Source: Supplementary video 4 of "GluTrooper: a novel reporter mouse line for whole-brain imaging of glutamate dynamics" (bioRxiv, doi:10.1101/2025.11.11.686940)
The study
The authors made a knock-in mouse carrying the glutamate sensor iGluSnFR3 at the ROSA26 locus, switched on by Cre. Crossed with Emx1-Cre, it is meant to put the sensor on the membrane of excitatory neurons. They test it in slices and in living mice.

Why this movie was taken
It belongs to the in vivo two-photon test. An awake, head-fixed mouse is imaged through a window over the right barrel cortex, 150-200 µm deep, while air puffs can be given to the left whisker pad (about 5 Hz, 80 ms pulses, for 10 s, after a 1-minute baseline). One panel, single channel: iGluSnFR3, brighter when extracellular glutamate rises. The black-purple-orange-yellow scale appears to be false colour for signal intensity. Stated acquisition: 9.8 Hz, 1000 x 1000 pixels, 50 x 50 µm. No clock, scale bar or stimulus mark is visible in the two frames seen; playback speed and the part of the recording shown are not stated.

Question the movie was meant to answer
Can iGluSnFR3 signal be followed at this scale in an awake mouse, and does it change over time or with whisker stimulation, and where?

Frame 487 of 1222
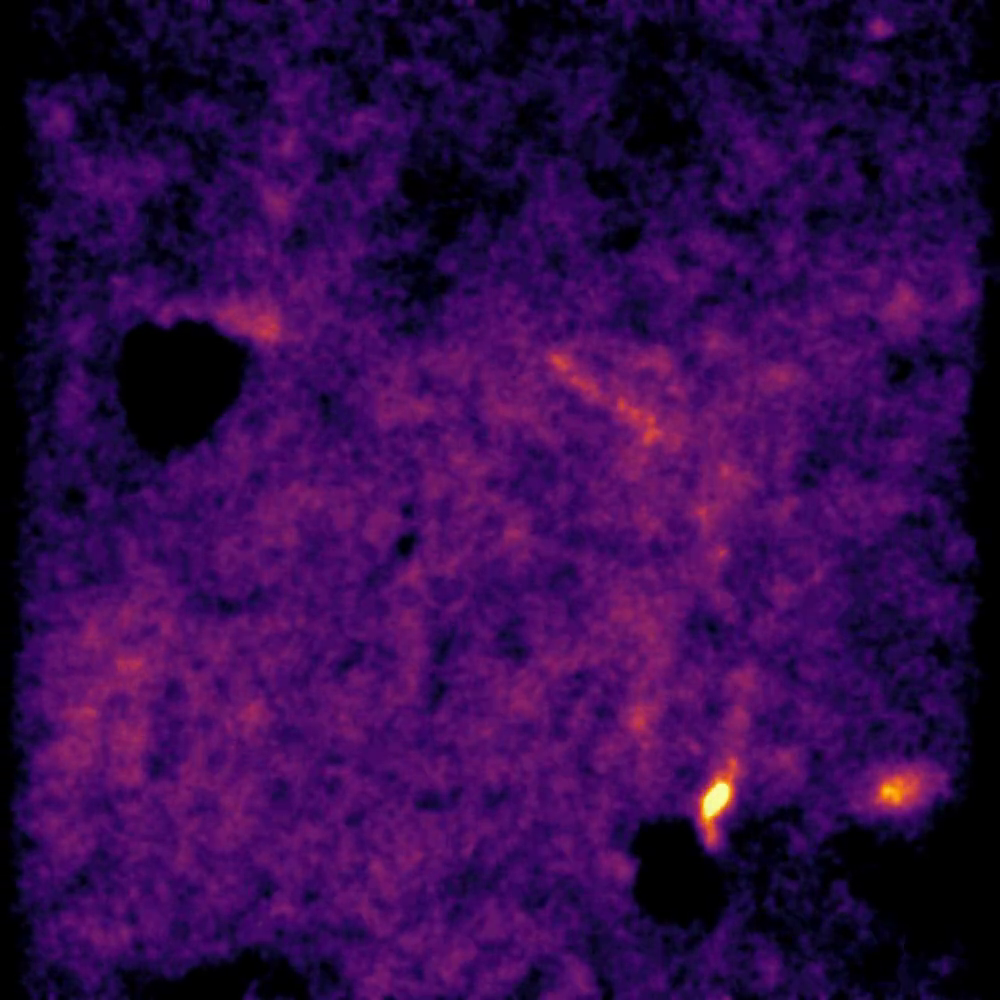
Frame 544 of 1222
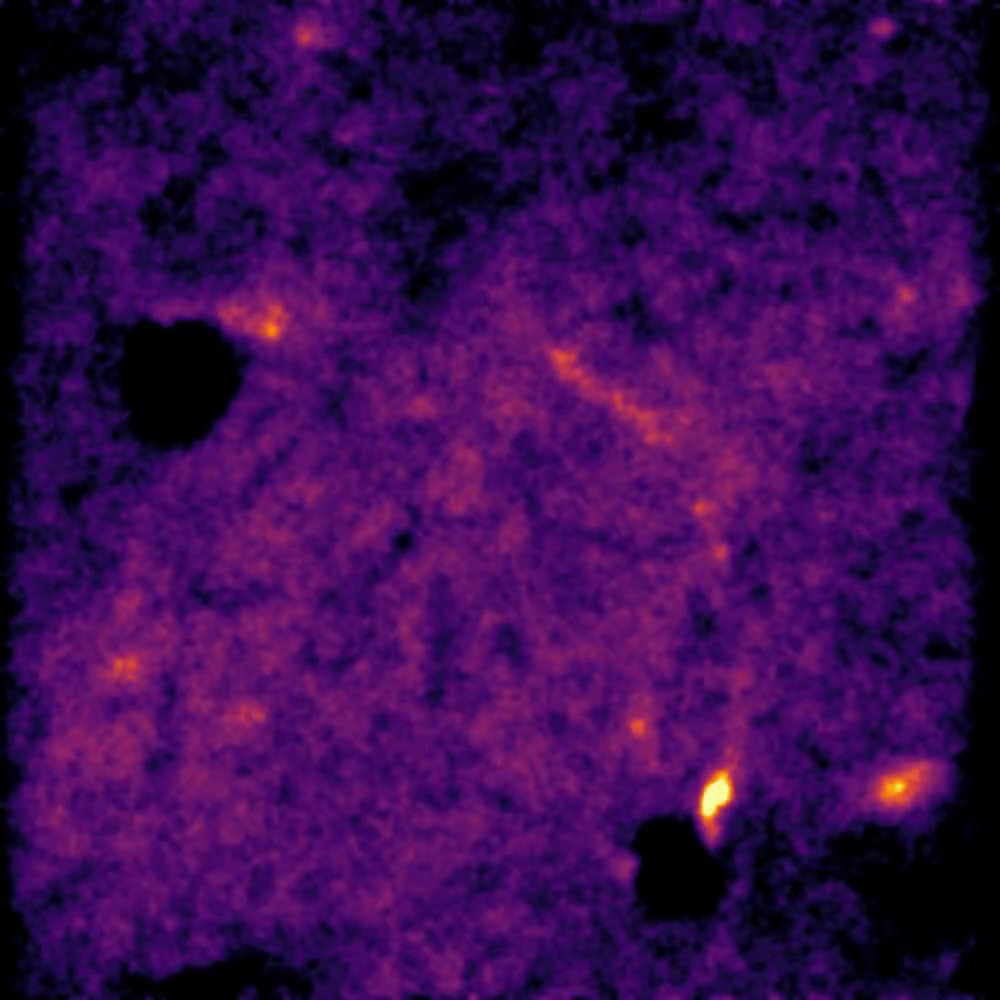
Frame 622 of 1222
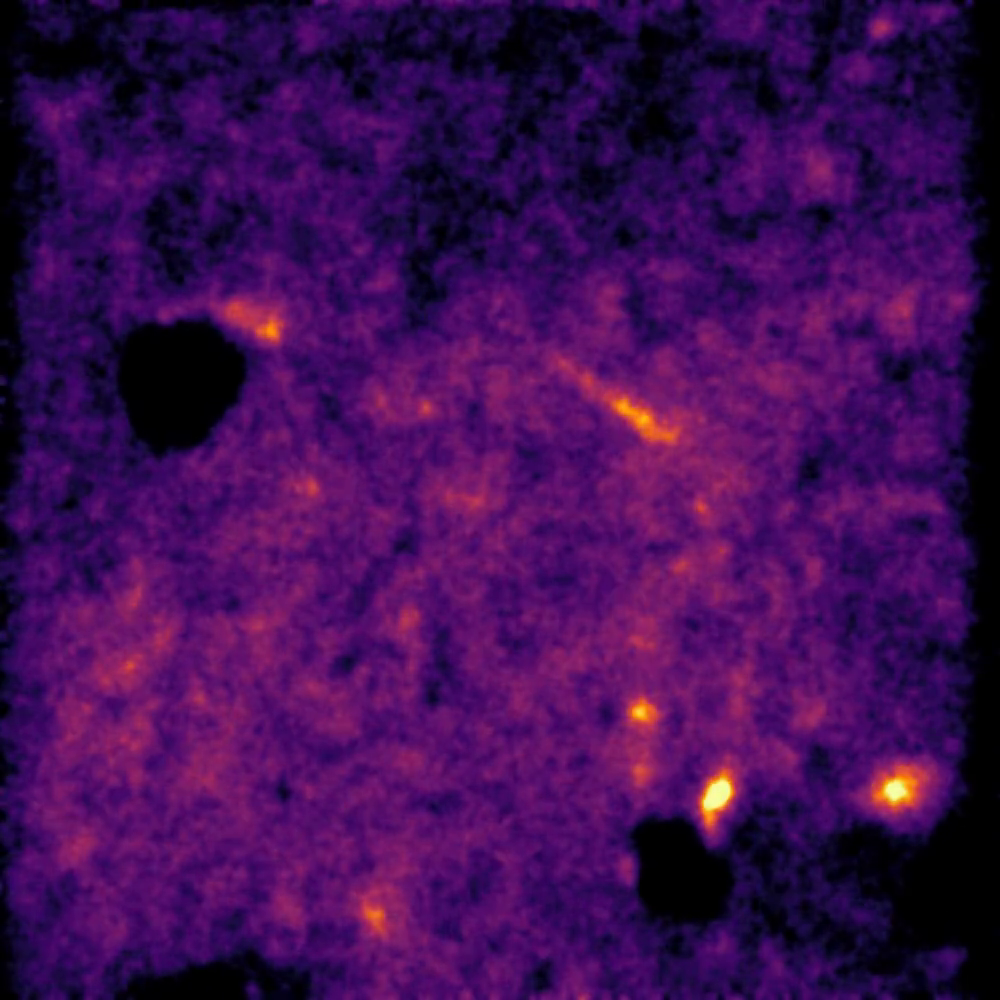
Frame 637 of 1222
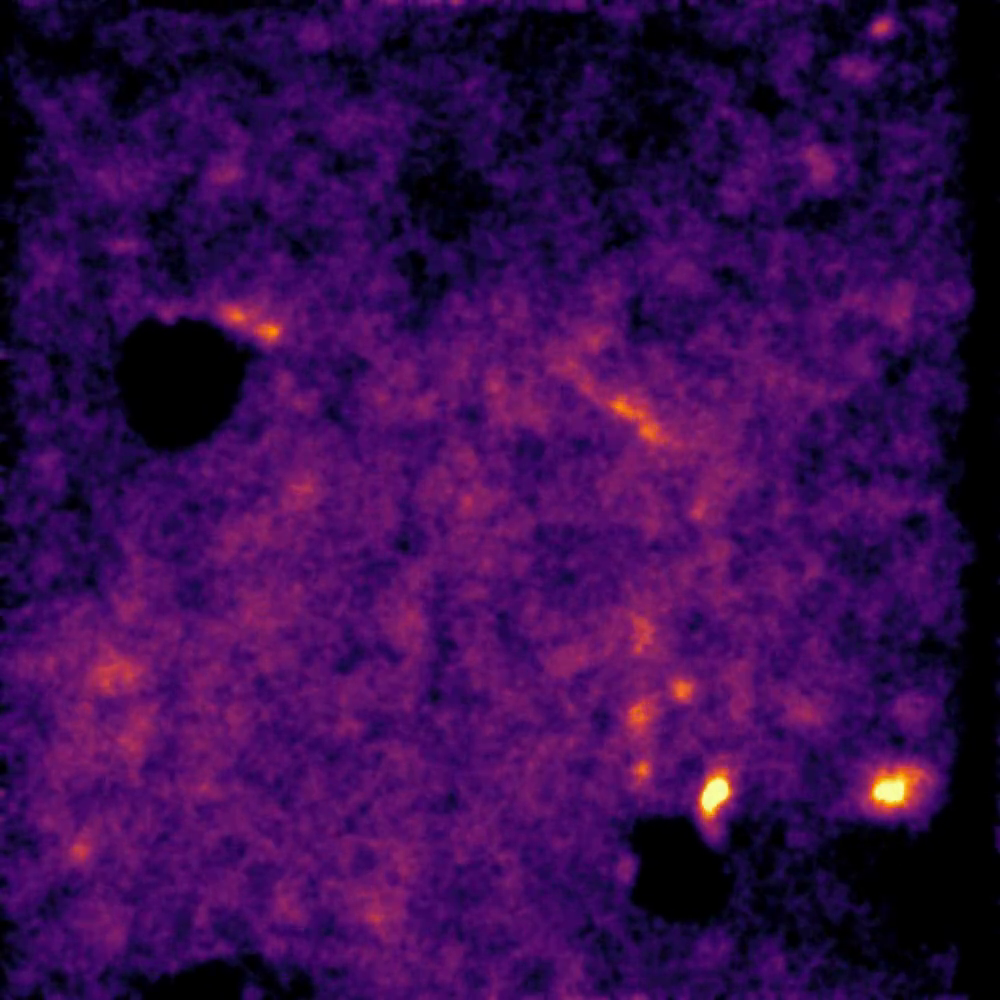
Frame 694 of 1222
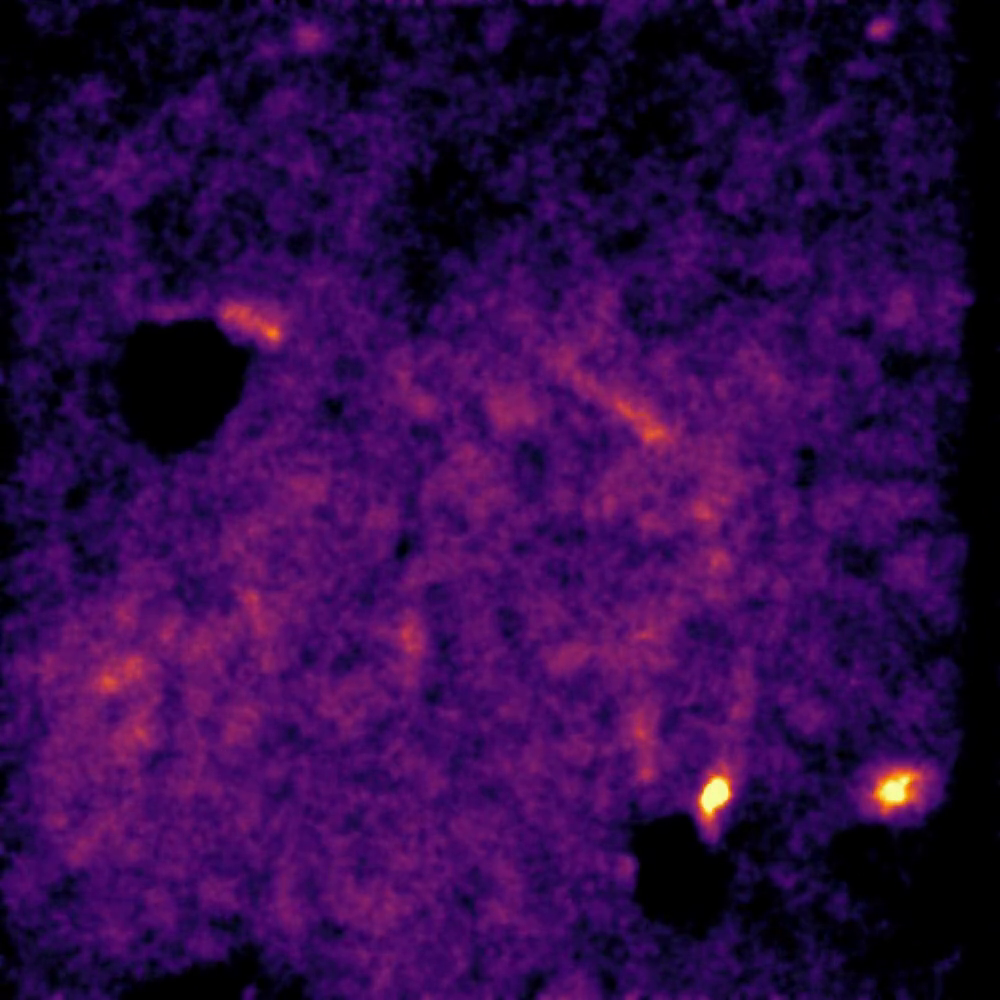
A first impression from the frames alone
The densest activation outside the grainy movie ends coincides with the expected whisker puffs. Seen and measured in the notes: a field-wide rise of about 12% peaks near 63 s, then some 20-25 sites stand out at once against about four usually, while the main neuropil holds level until about the expected end of the puffs. Established: whisker deflection drives glutamate release in barrel cortex. Inference: a summed onset response followed by sparse release at scattered synapses. Four other field-wide rises of 9-12% occur outside the window, so the site count is more distinctive than the mean. Timing assumes the movie starts with the recording and skips no frames, and the tissue slips at the same time.

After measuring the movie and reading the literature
Whisker puffs briefly light up many glutamate spots
During the one train of air puffs to a mouse's whiskers in this movie, more small glutamate-sensor spots in its touch cortex were bright together than at other times, as the paper's own figure already shows, although the tissue slipped sideways at the height of the burst, so movement may be part of it.

Tests that would settle the cause - repeated trains, sham puffs, behaviour and depth records - are not available. The count here is one train in one movie.

In this awake mouse, glutamate-sensor spots in barrel cortex flicker throughout, and the whole field brightens several times. The rise at 63.4 s is ordinary in size: peaks of 8-13% occur at four other times, and 30% of sham onsets match it. The number of spots bright together is more telling. At a strict threshold 14 stand out at 64.3 s, against at most 7 outside the window, while dark spots hardly increase. With a shorter baseline and looser thresholds the busy time near 12 s equals or beats it, so "densest" holds only at strict settings. The main neuropil stays near its level until about 70 s; the dim upper field does not.

The first reader had to assume when the puffs came. Figure 3 shows the same field, and the printed traces of four of six ROIs match the movie to within half a second, far better than shifted traces; two do not match at my estimated positions. The printed bars then place the puffs at about 59-60 to 69-70 s. The paper's mean response dips at onset and peaks at about 3.6 s, as the movie does. So this is, very probably, the evoked response already plotted in Fig. 3C-E.

How much is glutamate is less sure. The tissue slips about half a micron between 63 and 66 s, at the height of the burst, and its fine pattern does not return. Before the slip the count is only weakly raised, within reach of other epochs. A fast movement at 24 s also brings a smaller burst. In favour of release, fast frames elsewhere average 3.5 spots, while slow frames within the window still have 8.3; counts stay high after the fast slip and fall at about 70 s although the displacement persists; and 39 of 44 spots mostly recover. Depth movement can brighten boutons and is unmeasured. Arousal cannot be separated from whisker input, and that the spots are synapses is assumed.

Real puff-evoked release is about 75% likely to contribute. Responses to air puffs with this sensor family in awake barrel cortex were already shown, with finer timing, in layer 4. What the paper leaves out is a site count and the slip; one train cannot make a finding of either. Interest is low.

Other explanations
1. Movement or focus change alone (about 20%). FOR: the site maximum (64.3 s) overlaps the fast slip (64.0-65.2 s, about 0.25 um/s); pre-slip counts are not clearly raised; the pattern correlation falls from 0.95 to about 0.87 and stays low; motion at 24 s, 0.29 um/s, comes with a burst of about 10 sites at z>4. AGAINST: fast frames elsewhere average only 3.5 sites; slow frames inside the window still have 8.3; 39 of 44 sites mostly recover while the displacement persists. Left-border motion is clipped from 63.5 s and z is unmeasured.
2. Puff-triggered arousal or running, not whisker input as such (about 25%, compatible with real release). FOR: four field-wide rises without puffs. AGAINST: no test possible, no behaviour record.
3. Chance overlap with a spontaneous busy epoch (about 10%). FOR: about 8-16 s is similarly busy under some settings. AGAINST: alignment with the printed puff bar and Fig. 3E; strict-threshold lead.
4. Global gain change: largely rejected, the excess survives gain normalisation (8.8 against a largest other 10-s window of 6.5 at z>4).
5. Fall of the mean after the puffs as vascular or focus effect: open.

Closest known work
Nearest: the source preprint 10.1101/2025.11.11.686940, opened: same recording, same response, as ROI averages. Left as new: only a count of concurrently bright sites and the slip during the puffs, in one train.
PMC10250197 (iGluSnFR3), passages opened: same sensor family, air puffs and awake barrel cortex, with time-locked responses at thalamocortical boutons and spines; differs in layer 4, viral expression, adaptive optics and about 130-250 Hz imaging.
PMC5114608, passages opened: time-locked hindlimb-evoked iGluSnFR transients with local spontaneous fluctuations; differs in limb, sensor and Alzheimer model.
PMC7318612, passages opened: z-motion brightens or dims boutons in behaving mice; supports the movement rival; calcium sensor in visual cortex.
PMC8802326, abstract only: body motion drives spontaneous neural and hemodynamic fluctuations.

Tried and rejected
Fixed whole-movie baseline: early drift inflated counts, replaced by a running one. Re-registration: residual shift at most about 0.4 binned px. Gain normalisation, shorter baseline, exclusion of bright structures: excess remains, lead shrinks or vanishes at lower thresholds. Regression on mean and motion predicts 3.3 sites at z>4 against 9.4 seen. Sham onsets for the field mean: not distinctive. Pre-slip segment: not clearly raised. ROIs 4 and 5: no trace match at estimated positions; a patch about 80 px from my ROI 4 estimate has a 62-66 s peak five times any other, but it was chosen by that peak, so is not evidence. Top and bottom borders give no motion measure. Search for other papers on this mouse: none found.

